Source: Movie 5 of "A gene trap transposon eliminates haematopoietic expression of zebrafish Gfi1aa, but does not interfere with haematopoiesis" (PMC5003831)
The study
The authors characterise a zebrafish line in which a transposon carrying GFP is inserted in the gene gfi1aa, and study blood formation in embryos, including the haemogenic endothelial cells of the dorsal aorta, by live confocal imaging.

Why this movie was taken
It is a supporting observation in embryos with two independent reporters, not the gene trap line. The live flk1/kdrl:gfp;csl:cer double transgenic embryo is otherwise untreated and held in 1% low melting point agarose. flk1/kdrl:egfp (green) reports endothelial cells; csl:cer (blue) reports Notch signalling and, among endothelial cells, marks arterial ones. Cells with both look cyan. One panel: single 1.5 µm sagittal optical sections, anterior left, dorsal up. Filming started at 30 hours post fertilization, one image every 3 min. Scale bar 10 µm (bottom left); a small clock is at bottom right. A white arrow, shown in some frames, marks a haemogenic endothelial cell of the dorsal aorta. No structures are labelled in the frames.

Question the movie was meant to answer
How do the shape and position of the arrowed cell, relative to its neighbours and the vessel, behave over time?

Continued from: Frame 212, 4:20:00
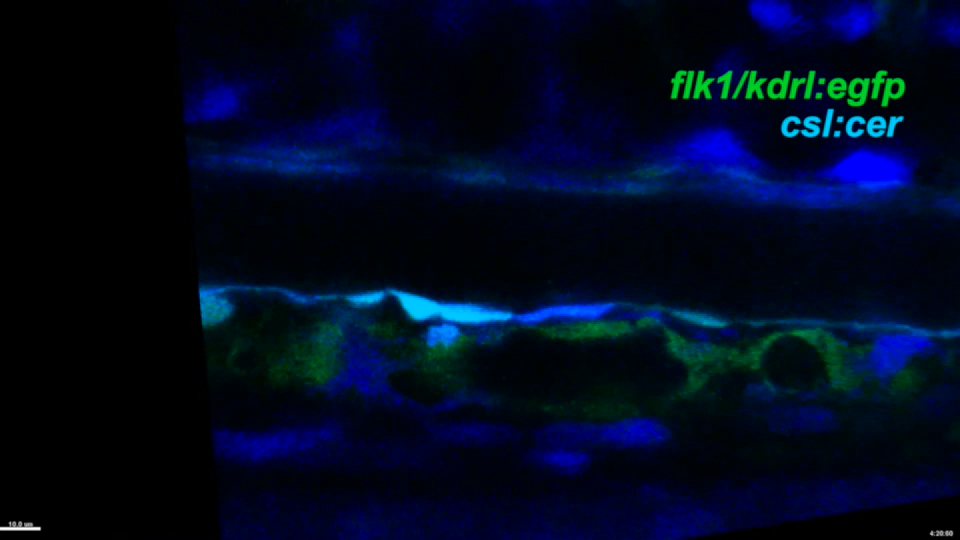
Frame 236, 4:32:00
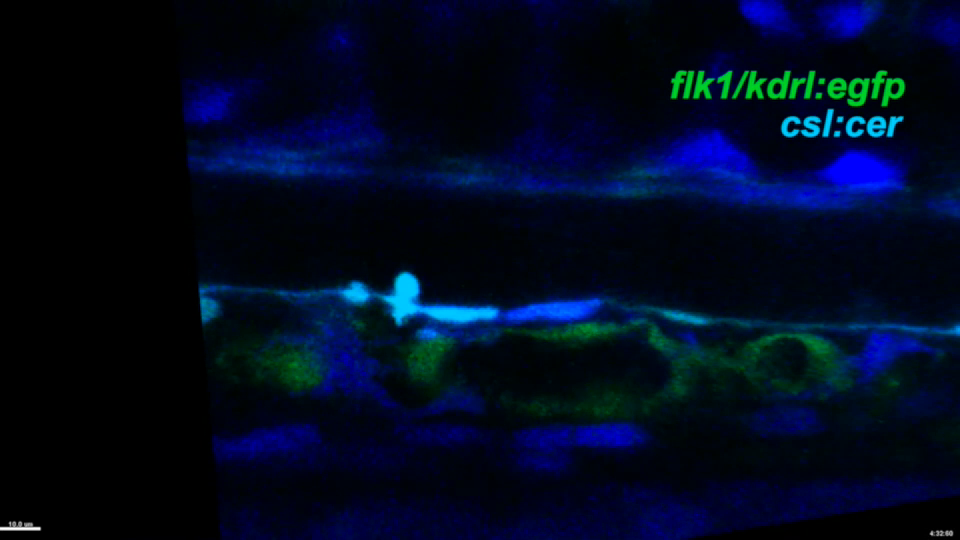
The arrowed cell abruptly breaks its flat shape at its anterior end, pushing a smooth, rounded bulge about 6 µm across into the aortic lumen. Through 4:29 its anterior wedge thickens to about 7 µm, with thin, irregular projections appearing on its underside at the border. By 4:32 the wedge has become this bulge, joined through a narrower waist to ragged projections pointing toward the vein. The posterior two-thirds remains a thin strap, and its csl:cer-rich link to the posterior neighbour is dimmer than before.

So fast a change, while the posterior neighbour and vein keep their shape, argues against a mere shift of slice. Bulging within 3 minutes could be a bleb, with actomyosin contraction driving cytoplasm out where the cortex is weak, or the first step of an exit. It points into the lumen, opposite to the usual zebrafish direction [PMC6105311]; early cell death is another possibility. The anterior neighbour has also rounded into a separate small knob, about 7 µm long and twice as thick as before, so both cells may share a disturbance. The csl:cer-positive body below thins to a cap, perhaps leaving the section.

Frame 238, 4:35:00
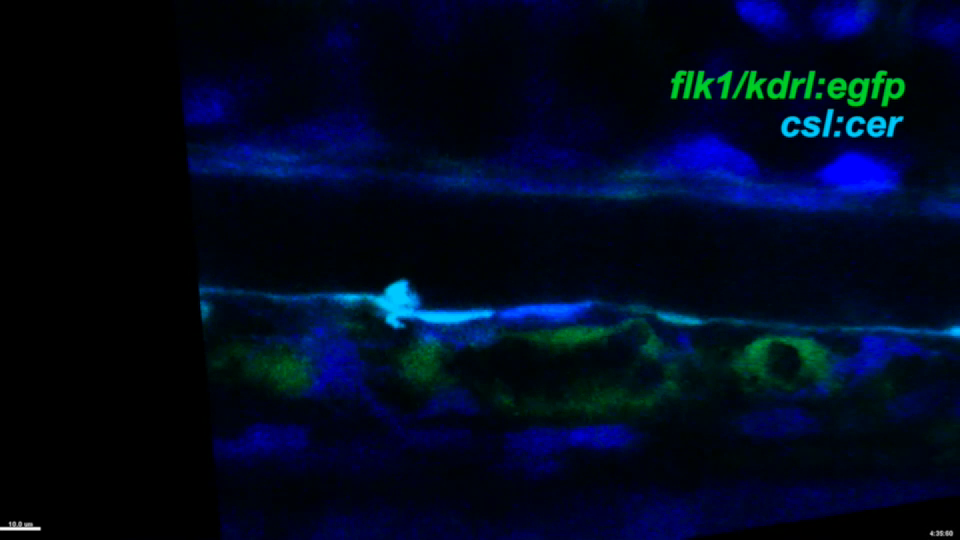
The arrowed cell's bulge into the aortic lumen is changing shape quickly rather than growing or pinching off. In 3 minutes the smooth dome loses its narrow waist and becomes a broader, ragged mass, about 8 µm across, seated directly on the floor. The projection beneath it, facing the vein, now ends in a short hook. This would fit a bleb being drawn back as actin rebuilds its cortex, with protrusive activity continuing on the underside; pulse or flow moving it during the scan could exaggerate the jagged edge.

The posterior strap thins slightly but stays continuous and joined to its neighbour, so the cell has neither left nor fragmented. Early death remains possible.

The knobbly profile just anterior is replaced by a smooth, thin strip reaching the bulge's base. The neighbour has probably flattened or left the section, which weakens my idea of a shared disturbance. The csl:cer-positive cap below fades, while a broader, faint csl:cer profile lies under the strap.

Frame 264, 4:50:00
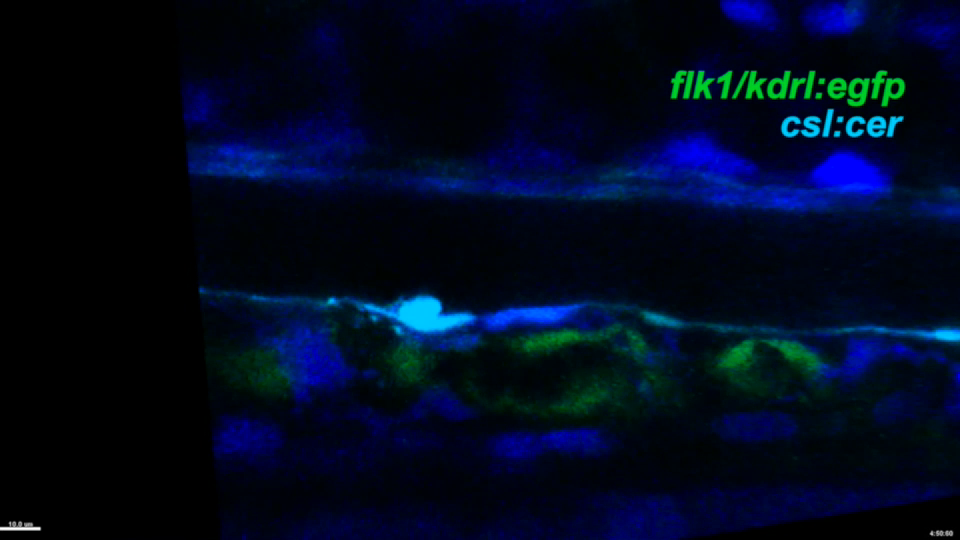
The rounded mass gathers itself above the aortic floor and slides posteriorly over a strap that stays flat. The ragged bulge is smoothed into a pointed wedge by 4:41 and becomes a sphere about 9 µm wide by 4:44, with a mottled, dimmer interior. A thin process already runs beneath it, continuous with the strap. By 4:47 the mass is uniformly bright and lies about 8 µm farther posterior, against the anterior tissue drift. At 4:50 it sits on the strap, and the connected profile is still about 27 µm long. Its posterior contact persists.

Because strap and anterior process both run under the mass, a separate cell riding over a flat one fits better than one cell contracting. The mass is as bright in kdrl:egfp as the wedge it arose from, brighter than the anterior neighbour was, so the wedge is its likelier source. The 30 µm profile may then have been two overlapping cells; a large bleb is still possible. Rounding fits endothelial-to-haematopoietic transition. The beads beneath could be retraction fibres, basal blebs like those seen in other zebrafish work [PMC6105311], or signs of death.

In the vein, the posterior kdrl-lined space flattens to an arch, so its earlier expansion did not last.

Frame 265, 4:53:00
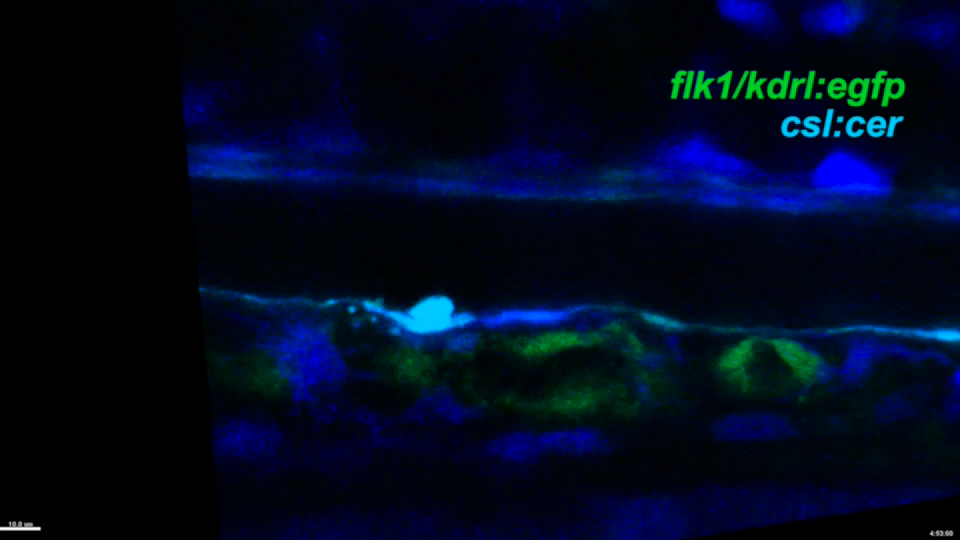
The rounded body keeps moving posteriorly over the strap, though more slowly: about 3 µm in 3 minutes, after 8 µm in an earlier step. The posterior tip and its contact hardly move, so less of the strap is left exposed ahead of the body. The anterior process remains and looks thicker and brighter, so the whole profile is still about 27 µm long. The flat cell beneath is therefore not being withdrawn as the body travels.

The body still faces the lumen, now with a notch at its base on either side. That fits a second, rounded cell sliding on a flat one better than a single contracting cell, though a bleb-like mass shifting over a spread base remains possible. Blood flow in the aorta runs posteriorly and could help push it. Exit toward the vein is not visible.

Beads beneath the process are more distinct and scattered. They could be broken retraction fibres, but more of them modestly strengthens the case for membrane shedding or early death. The anterior floor looks thin but mostly continuous.

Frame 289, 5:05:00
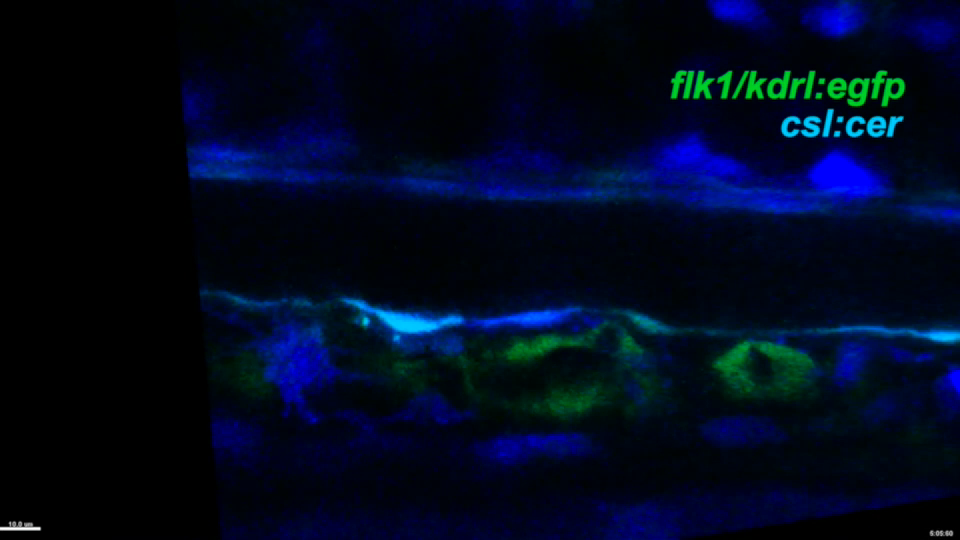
The aortic floor has lost the rounded body into the bloodstream, while the cell beneath it stays. The body first finished separating: by 4:56 it was a smooth sphere about 9 µm wide, 2 µm farther posterior, perched on the strap by a narrow base. By 4:59 it was gone. In that same image an angular double-positive profile appeared in the lumen, roughly 110 µm posterior and close to the floor. Blood in the dorsal aorta flows posteriorly, so this is probably the sphere, distorted by moving during the scan, though identity is not proven.

The strap and its anterior process still span nearly 30 µm through 5:05, bright in both reporters, with a thin posterior contact. A separate rounded cell sliding over it and detaching fits best. That cell most likely came from the bright anterior wedge, where the arrow was first placed, so the arrowed cell itself may be the one that left. A large shed bleb or dying cell remains possible, but the beads now thin out and the strap looks healthy. Release was luminal, unlike the usual zebrafish exit toward the vein [PMC6105311], and the floor shows no obvious gap.

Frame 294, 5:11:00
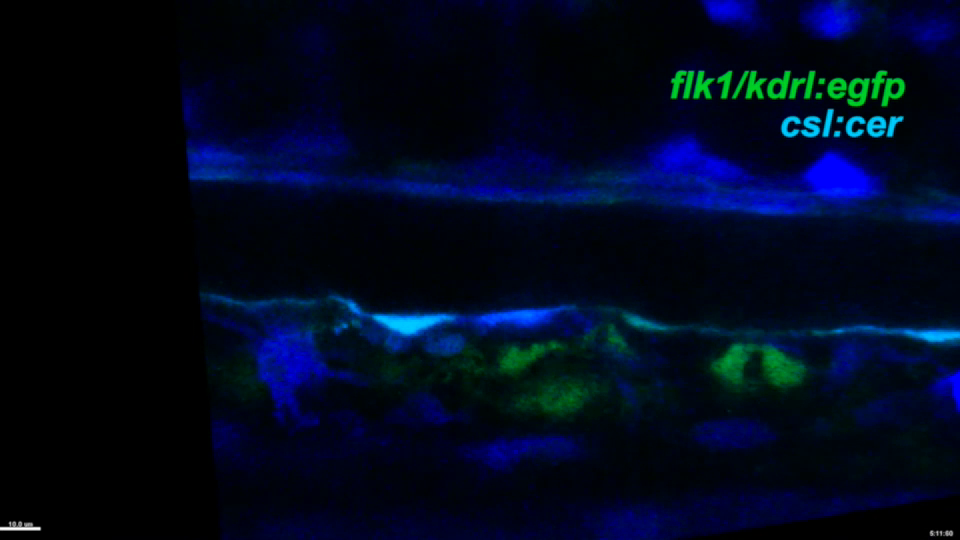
The cell left behind stays in the aortic floor after the sphere's release, but its body now points toward the vein. Until 5:08 it keeps a shallow, rounded belly; by 5:11 its luminal face is flat and its underside forms a keel about 4–5 µm deep. This redistribution could begin the ventral bending typical of zebrafish haemogenic cells, but it is one time point, without rounding. Its posterior contact is faint yet unbroken. The anterior process persists through a thinner, dimmer neck, so it may be a stretched extension or a separate cell's edge.

Beneath it, the faint csl:cer profile resolves into two rounded bodies. The keel points between them, so packing against neighbours could explain its shape, as could a shifted slice.

The beads have not cleared as I suggested: two are distinct at 5:08, then become finer puncta by 5:11, consistent with fragmenting membrane remnants. The cell itself remains bright and intact, arguing against its death. In the vein, the posterior kdrl-positive profile becomes two lobes around a slit, probably a reshaped lumen.

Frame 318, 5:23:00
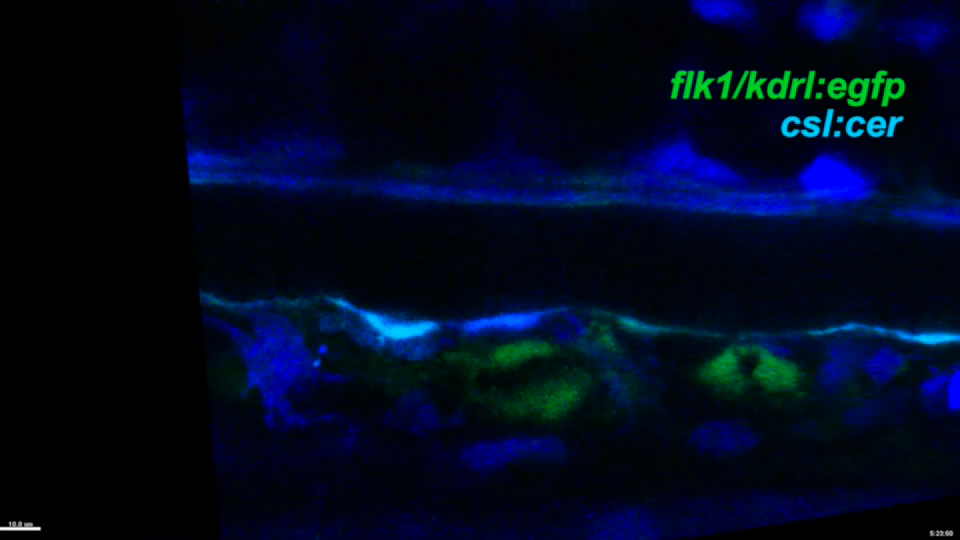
The cell left in the aortic floor is sagging toward the vein, its clearest step yet toward the usual zebrafish exit route. Its underside briefly flattens at 5:14, then rounds into a deep belly that lasts from 5:17 to 5:23. The luminal face is nearly flat until 5:17 and clearly concave only at 5:20 and 5:23, when the cell hangs as a crescent between raised ends, about 2 µm below them. The posterior neighbour stays flat, which favours cell-specific bending, probably by actomyosin tension; two time points cannot exclude the pulse or a shifted slice.

The cell has not left. Its bright body is about 18 µm long, against 22 µm just after the sphere's release, so it has become more compact. Its anterior process is now continuous with the body, supporting an extension rather than a separate cell's edge. The stretch linking it to its posterior neighbour is thin and, by 5:23, dimmer.

The two csl:cer-positive bodies now form one band cradling the belly, suggesting accommodation or overlap in the section. By 5:17 two beads sit beside the branched csl:cer-positive cell and stay there. It may be capturing debris, but uptake is not visible.

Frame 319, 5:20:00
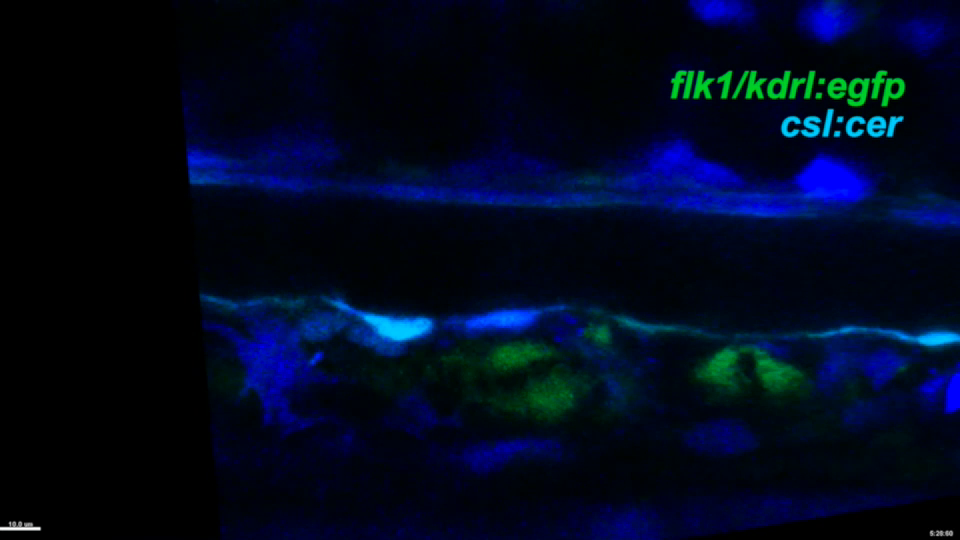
The crescent does not hold: from 5:23 to 5:26 the remaining floor cell refills into a compact wedge. Its luminal face rises from about 1.7 to 0.7 µm below its ends while the belly keeps its depth, leaving a body about 17 µm long and 5 µm thick. In other zebrafish work, apical contraction during exit oscillates over roughly 40 minutes [PMC6105311], so a reversal within 3 minutes fits the pulse or a shifted slice better than true relaxation, though remodelling remains possible.

A steadier change lies at its posterior end. This is now blunt, and the csl:cer-positive bridge to the posterior neighbour is at its faintest, so the contact may be loosening as the cell compacts; the bridge could also be leaving the section. The anterior process still ties the cell to the floor, and it has not left.

Beneath, one csl:cer-positive body hugs the belly while another brightens under the anterior process. The two beads beside the branched cell now appear as one short rod, so they may have turned or come together. Uptake is still not visible.

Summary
The dorsal aorta's floor carries blood while some of its Notch-active endothelial cells prepare to leave and become blood cells. In other zebrafish work these cells bend, round up and exit toward the vein [PMC6105311]. Here the arrowed profile, strong in kdrl:egfp and csl:cer, stayed flat and about 30 µm long from 2:50 to 4:29. Its anterior half usually thinned when its posterior half thickened, in step with its posterior neighbour, which suggests the pulse or small plane changes. A farther anterior double-positive cell repeatedly rounded beneath the floor, fitting emergence, but drifted to the image edge before any exit was seen.

From 4:23 to 4:29 the anterior wedge thickened to about 7 µm. At 4:32 it bulged into the aortic lumen; it rounded into a 9 µm sphere, moved posteriorly over the strap beneath, and by 4:59 was gone, probably into the bloodstream. A double-positive cell stayed in the floor. Its body shortened from about 22 to 17 µm, became briefly crescent-shaped at 5:20–5:23 and was a compact wedge at 5:26, with a fading link to its posterior neighbour. Meanwhile the ventral tissue drifted anteriorly, and the kdrl-lined spaces of the probable vein changed shape.

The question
The movie answers this in good part. The arrowed cell first holds its length, contacts and place in the floor (2:50, 3:05, 4:05), drifting anteriorly with the tissue. Its anterior part then rounds up, slides over the floor and detaches into the lumen (4:32–4:59; seen at 4:50), while a flat cell remains beside the posterior neighbour and later compacts (5:26). I favour the 30 µm profile being two overlapping cells, of which the anterior one, first under the arrow, left. The released body is as bright in kdrl:egfp as the anterior wedge, brighter than the anterior neighbour. The arrowed cell could instead have stayed and shed a large bleb. Single sections, near-saturated signal and an arrow that is gone after 3:26 cannot settle this. Completed exit toward the vein is not seen.

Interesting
First, a double-positive body apparently left through the lumen. It could be a haemogenic cell released luminally, as in mouse, or a dying cell or shed bleb, since beads of debris remained. In another movie of this study a gene-trap-positive floor cell also bulged into the lumen and released a round body, leaving part in the wall. In zebrafish without circulation, such cells protrude into the lumen [PMC6105311], so flow may influence the direction. Disappearance is clear, its nature uncertain. Test it with fast volumetric imaging, a nuclear marker, a death reporter and photoconversion.

Second, a csl:cer-positive body stayed beneath the arrowed cell for much of the movie, and from about 5:11 such bodies lay against the remaining cell's belly. They might be stromal cells that support or accommodate bending. Proximity is fairly certain, function a guess. Lineage markers and targeted ablation would test it.

Third, a csl:cer-positive cell moved about 14 µm through the probable vein region between 3:44 and 4:05, against the tissue drift, then faded from the section. Active migration is moderately likely; haematopoietic identity is unknown. Tracking it in three dimensions with runx1, cmyb or macrophage reporters would help.

